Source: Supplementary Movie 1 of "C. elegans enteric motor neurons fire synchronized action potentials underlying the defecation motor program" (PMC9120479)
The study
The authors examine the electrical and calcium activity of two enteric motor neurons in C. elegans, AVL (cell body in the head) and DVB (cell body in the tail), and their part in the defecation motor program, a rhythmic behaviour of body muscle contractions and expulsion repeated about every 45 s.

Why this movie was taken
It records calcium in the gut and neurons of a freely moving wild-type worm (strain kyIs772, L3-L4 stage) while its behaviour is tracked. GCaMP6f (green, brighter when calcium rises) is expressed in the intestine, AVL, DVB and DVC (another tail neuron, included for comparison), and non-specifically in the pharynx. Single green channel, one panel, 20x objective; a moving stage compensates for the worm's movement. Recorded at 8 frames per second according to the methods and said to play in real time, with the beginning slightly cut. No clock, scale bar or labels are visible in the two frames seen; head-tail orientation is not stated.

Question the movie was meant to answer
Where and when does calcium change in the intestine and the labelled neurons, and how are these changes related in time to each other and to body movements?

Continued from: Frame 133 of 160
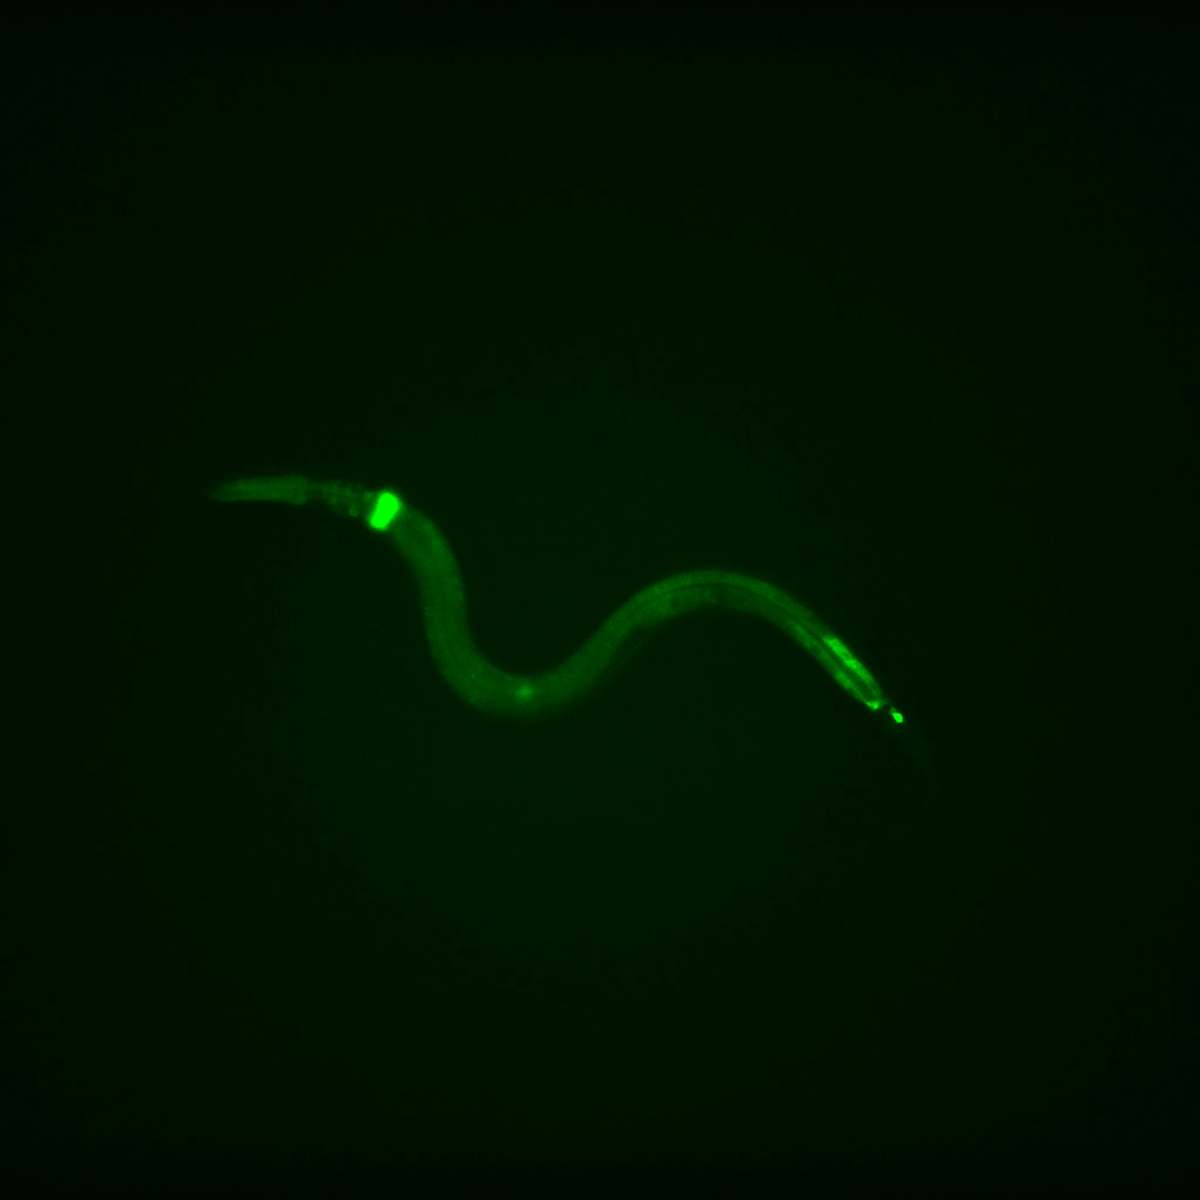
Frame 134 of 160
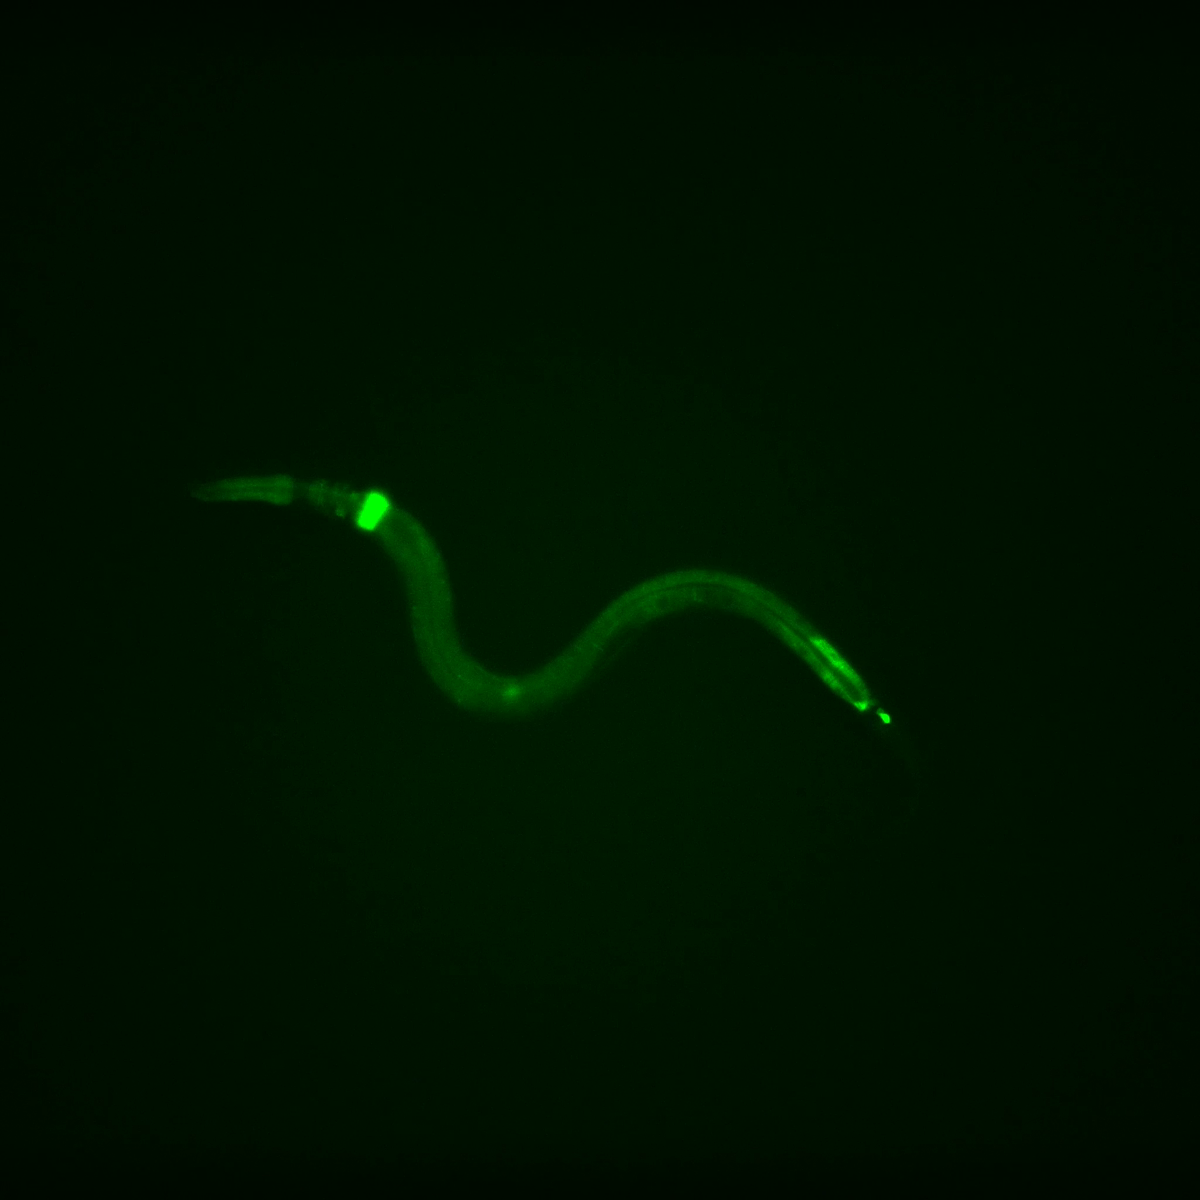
The gut stays in its quiet phase, and this single step of about 0.125 s shows no new calcium event. The main intestine remains low, the posterior patches keep their pattern and the anterior ring stays bright. AVL's soma shows no rise and the tail spot remains compact, so neither enteric neuron is visibly firing again.

The bright midgut point loses a little more contrast against the gut around it, continuing the fall from its peak. A gradual decay like this fits calcium being cleared after a confined release, although one step is too short to rule out an inclusion leaving focus.

The locomotor muscles produce no resolvable progress in the reversal. Ring, midgut point, bends and tail spot all shift together with posture preserved, which fits stage motion or passive displacement. The ring-to-tail span is essentially unchanged, so body-wall contraction is not evident, and no enteric pulse is discernible.

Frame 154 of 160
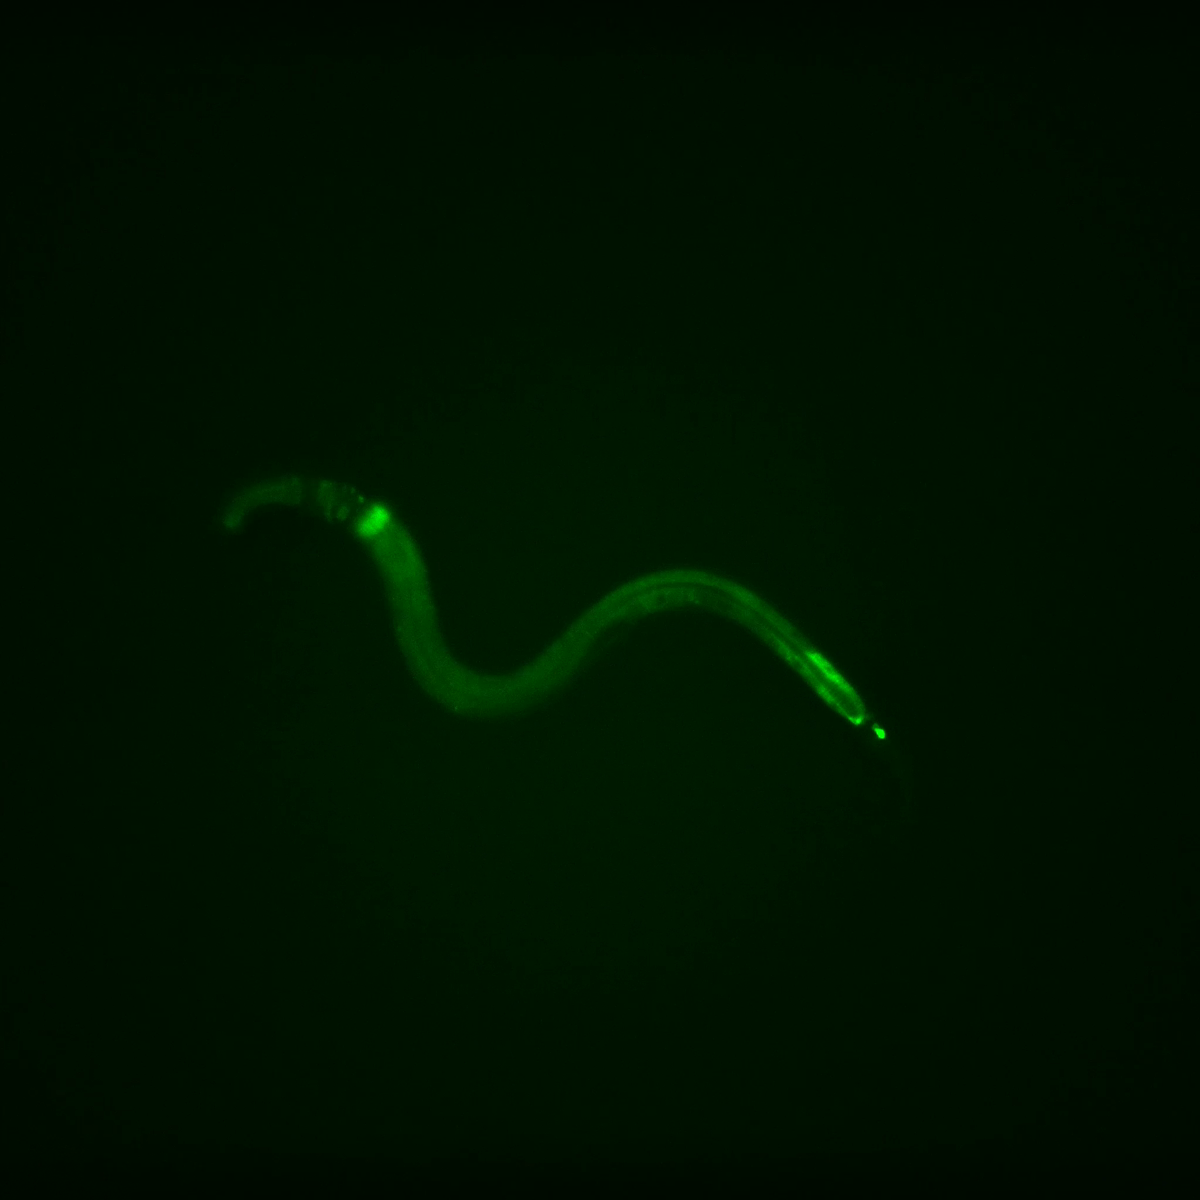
The main gut stays in its quiet phase, while the anterior ring loses calcium signal on its own schedule. The ring stays saturated for most of this 2 s interval, flickers slightly about 0.3 s before the end and dims patchily in the last step, and no wave follows behind it. The head is sharply bent, so a transient linked to posture or body roll is possible. Defocus alone is less likely, because small spots just ahead of the ring stay crisp, although the corpus of the pharynx blurs.

The midgut point fades within about 0.5 s, after lasting roughly 1.1 s in all. Its rise and smooth decay, with the surrounding gut unchanged, fit a brief local calcium event, but an inclusion rolling out of focus remains possible.

The locomotor muscles drive a slow reversal for about the first 1.5 s, with ring and tail sliding tailward as the bends edge headward. It then stops as the head curls, and the bends begin to drift back tailward. Neither AVL nor the tail spot shows a clear rise, and no enteric pulse is discernible.

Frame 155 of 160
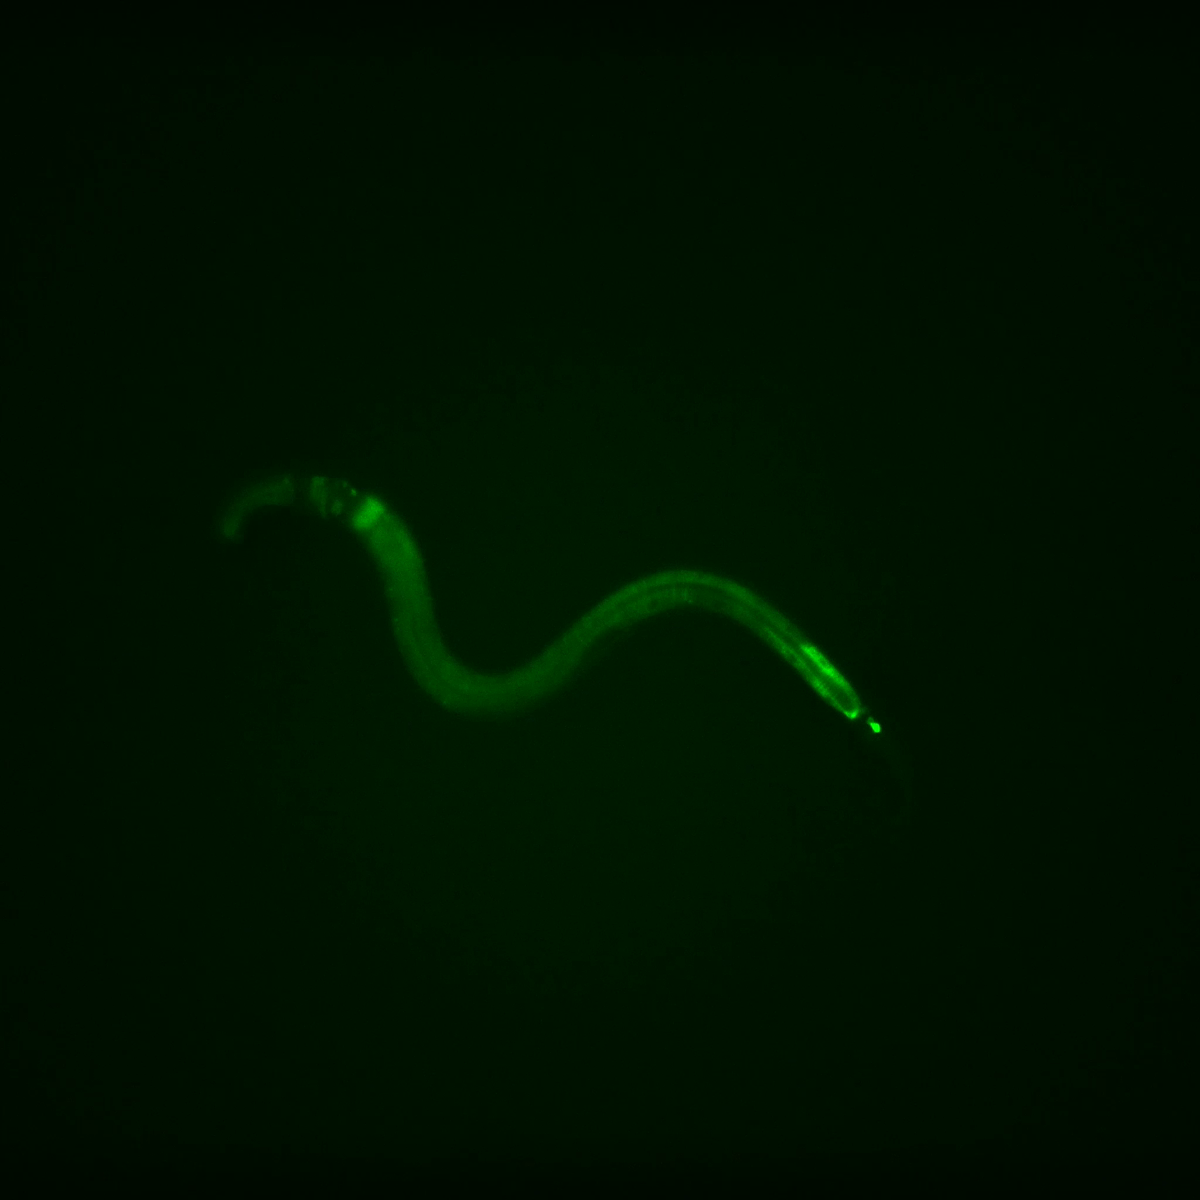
The locomotor muscles appear to switch the worm from its stalled reversal to forward crawling. In this single step of about 0.125 s, the head, anterior ring, posterior gut end and tail spot all slide headward along the body's path, by roughly 1% of body length, while the two main body bends hold nearly still. Stage motion alone would have carried the bends along too, but one step cannot establish a sustained change of direction. The ring-to-tail span is unchanged, so this is not body-wall contraction.

The anterior ring keeps losing GCaMP signal and now looks more evenly dim. Continued calcium clearance could do this, although its softer edges suggest that focus or body roll contributes. The main gut stays low with the same posterior patches, so the ring's decline still does not accompany a new wave. AVL's putative soma shows no rise and the tail spot stays compact, leaving no sign of new neuronal firing, and no expulsion is discernible.

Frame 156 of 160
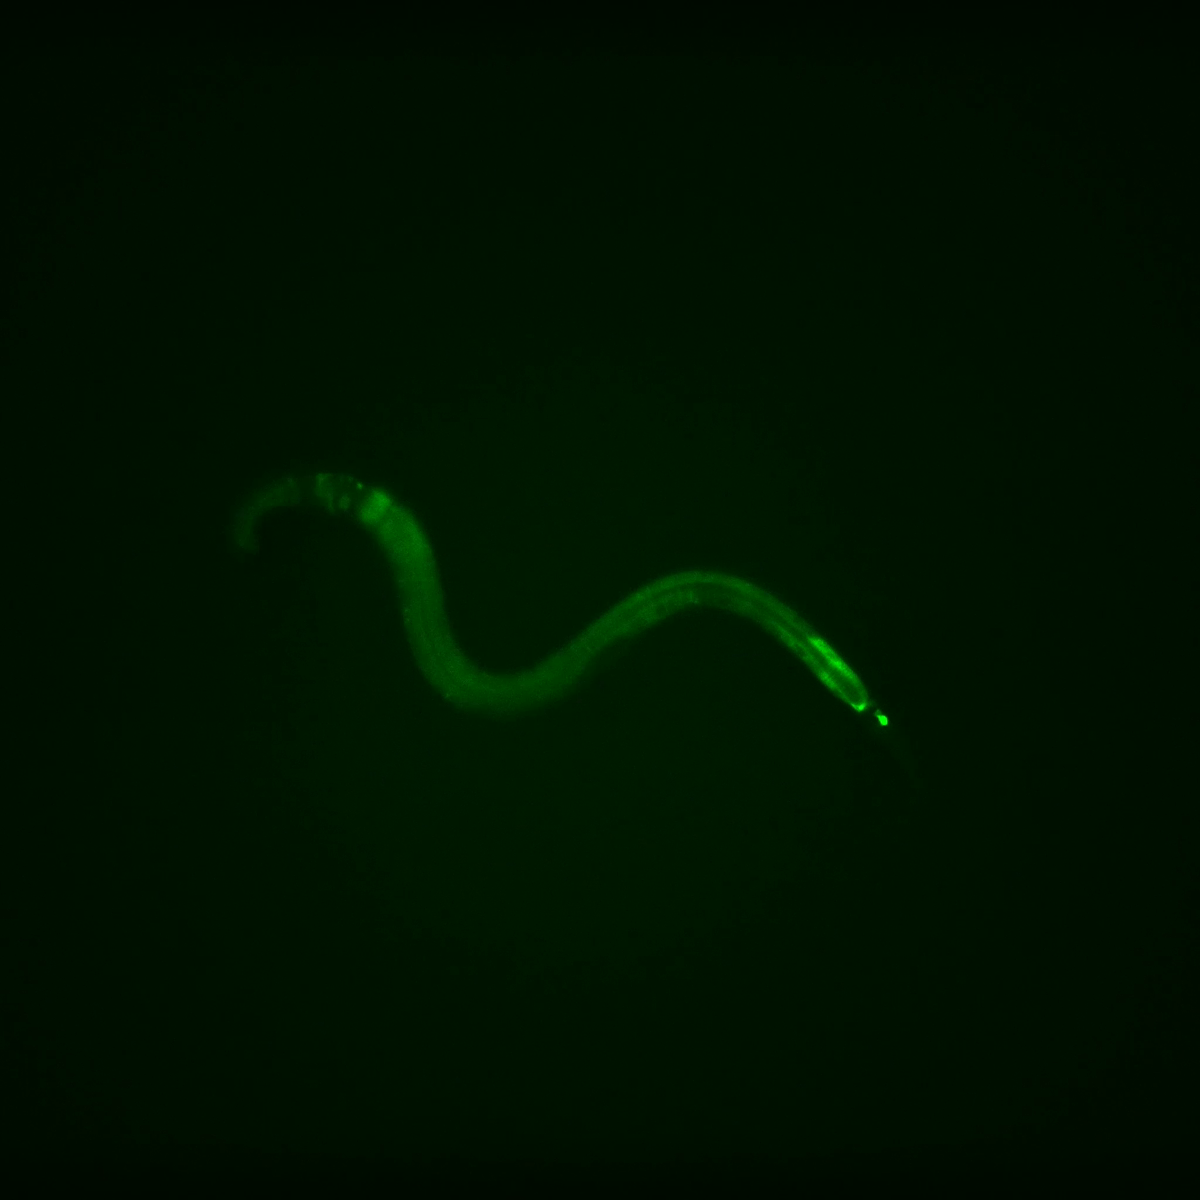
The locomotor muscles continue the forward crawling that began in the last step, which makes the switch from reversal more convincing. Over about 0.125 s, the two main body bends move tailward in the field about twice as far as the ring or tail spot, which mostly move sideways. If part of this is a shared stage shift, what remains is the whole body sliding headward through its bends by roughly 1% of its length, as before. A small speck in the midgut also falls headward of the bend crest. The ring-to-tail span is unchanged, so this remains crawling, with no sign of a defecation contraction.

The anterior ring loses more signal and now barely exceeds the gut behind it. Small points just ahead of it stay crisp, so falling calcium probably contributes, although body roll is not excluded. The posterior gut patches keep their pattern, AVL's putative soma shows no clear rise and the tail spot stays compact, so the gut and enteric neurons remain quiet.

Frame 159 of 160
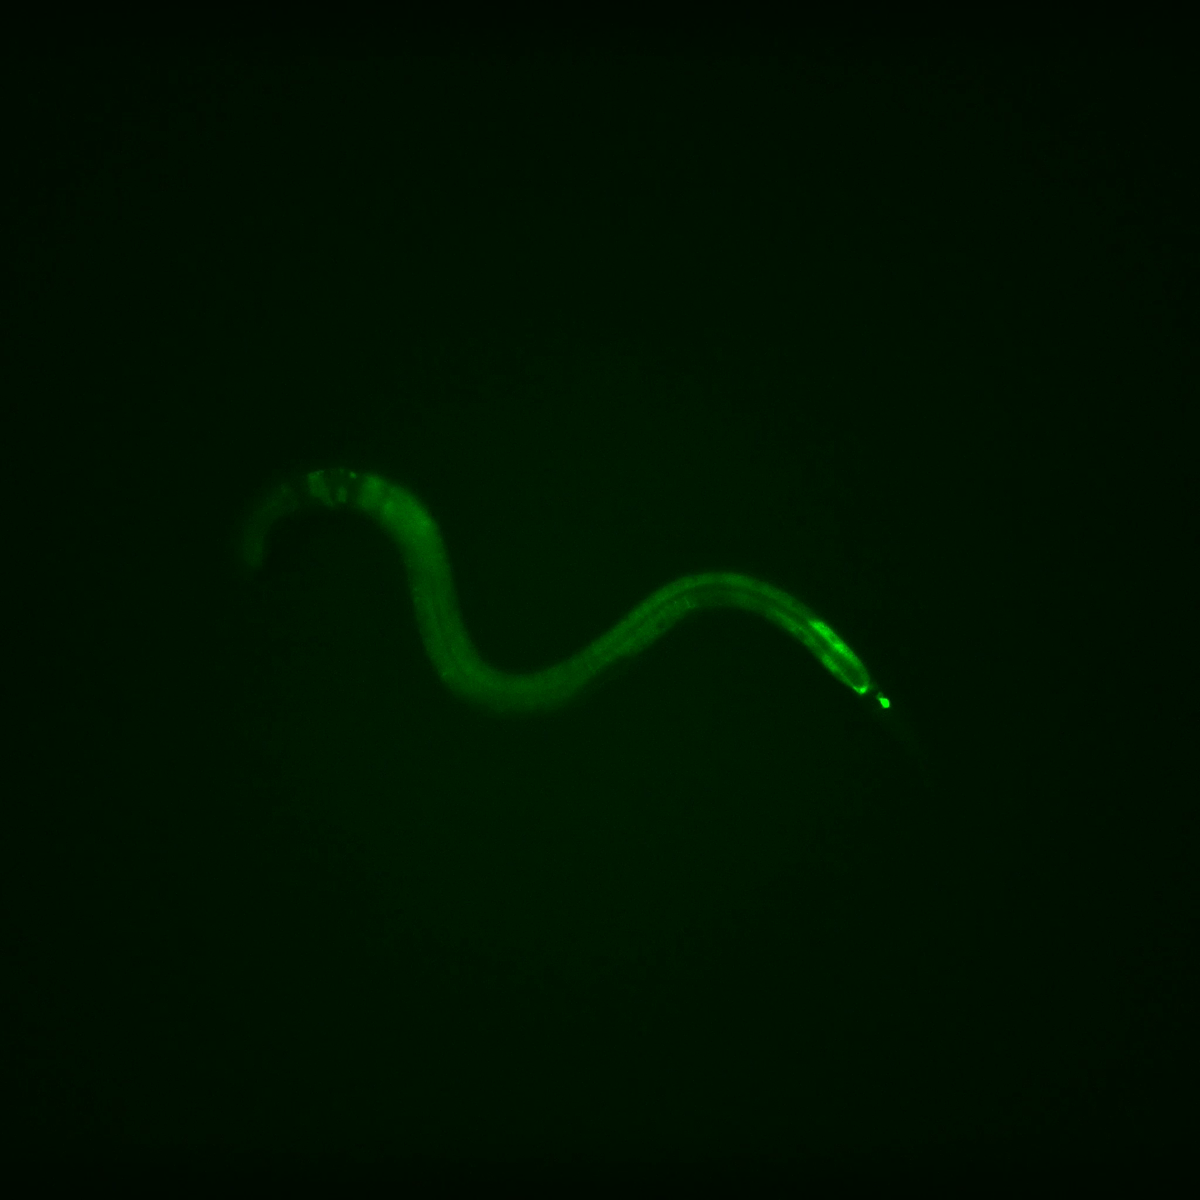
The locomotor muscles sustain forward crawling, with bends travelling tailward along the body for about another 0.3 s. Both main bends shift tailward, while the tail spot moves along its path towards the head and the nose advances into the head curl. After allowing for a shared stage shift, the whole body slides headward by roughly 2% of its length, which confirms the switch from reversal. The ring-to-tail span holds, so no defecation contraction is evident.

The anterior ring fades until it matches or falls slightly below the segment behind it. That segment keeps its signal and nearby points stay crisp, so falling calcium in the ring is likely, though body roll remains possible. With the ring faint, the striped terminal bulb of the pharynx is clearly separate ahead of it, which supports its identity as the first gut ring. It fades with no gut wave, so these anterior cells remain uncoupled from the rest of the intestine here.

The main gut stays low with its posterior patches, and neither AVL nor the tail spot brightens, so the movie nears its end with the enteric system still between programs.

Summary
The worm's gut sets the defecation rhythm and enteric neurons help execute it. In other work, IP3-receptor calcium release in the intestine paces the cycle, protons from the gut trigger posterior contraction [PMC9374441], and gut NLP-40 activates AVL and DVB, which drive the expulsion muscles [PMC3784516]. The movie plays in real time at 10 file frames per second (8 images plus two repeats), so it lasts about 16 s.

A patch of anterior gut brightened first, from about 0.4 s. Posterior cells followed at about 1.4-1.7 s and midgut patches at about 2 s; most of the intestine was saturated by about 2.4 s. The posterior body then shortened, by about 3-4% of the ring-to-tail length, and relaxed by about 4.4 s. A short anterior segment joined the wave late, by about 3.8 s, as the anterior half began to recover; recovery reached the last posterior cells by about 6.2 s. AVL's soma and axon lit up at about 5.2 s and the probable DVB soma 0.1-0.2 s later. A second shortening of about 5% followed at 5.6-5.9 s, and a fan-shaped, muscle-like sheet near the anus flashed at about 5.9, 6.7 and 7.5 s. AVL then decayed slowly, and the main gut wave and neuronal firing did not recur.

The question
The movie answers most of it. The order is gut calcium, posterior contraction, AVL and DVB, a second contraction, then activity near the anus. The gut rise (frames 4-24) begins in the anterior gut, with a separate posterior onset about 1 s later and a midgut recruited too fast to order. The neurons (frames 53-56) fire about 3 s after the gut saturates, when it is already recovering from the anterior end. AVL, its axon and DVB are near-synchronous; a DVB lag of one or two images is too small to establish order. The link to movement rests on body length (frames 24-45 and 56-75): the first shortening lies mostly in the posterior half, while the second could not be localised. The flashes near the anus (frames 60-77) probably mark expulsion-muscle activity, but GCaMP is not reported there and no gut contents are seen leaving. With one program, neither period nor causation can be judged.

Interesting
The first gut ring flickers independently of the gut wave: it is low in frames 9-15 and 20-25 and fades finally in frames 154-159. It lies just behind a separately visible terminal bulb, where the four first-ring gut cells sit [PMC13675006]. I am confident of the change, but not of calcium as its sole cause, since head posture changes too. A calcium-insensitive reference in the same cells, as in the authors' second movie, would test this.

The short segment behind the ring joined the main wave about 1.5 s late (frames 24-39). Its cells may be weakly coupled or have a higher release threshold. The delay is fairly secure, while the mechanism is a guess. Gap-junction (innexin) mutants and single-cell calcium imaging could test it.

The worm crawled forward until the posterior contraction (frames 1-25), reversed between the two contractions (frames 28-55), nearly stopped during the second, and moved forward after the anal flashes (frames 76-88). This is the locomotion pattern linked to defecation in other work, with backward movement between contractions and forward movement after expulsion [PMC4657007]. Confidence from one cycle is modest, since another reversal came later (frames 97-149). Many cycles should be aligned to the gut wave, in wild type and in worms lacking NLP-40 or AVL.

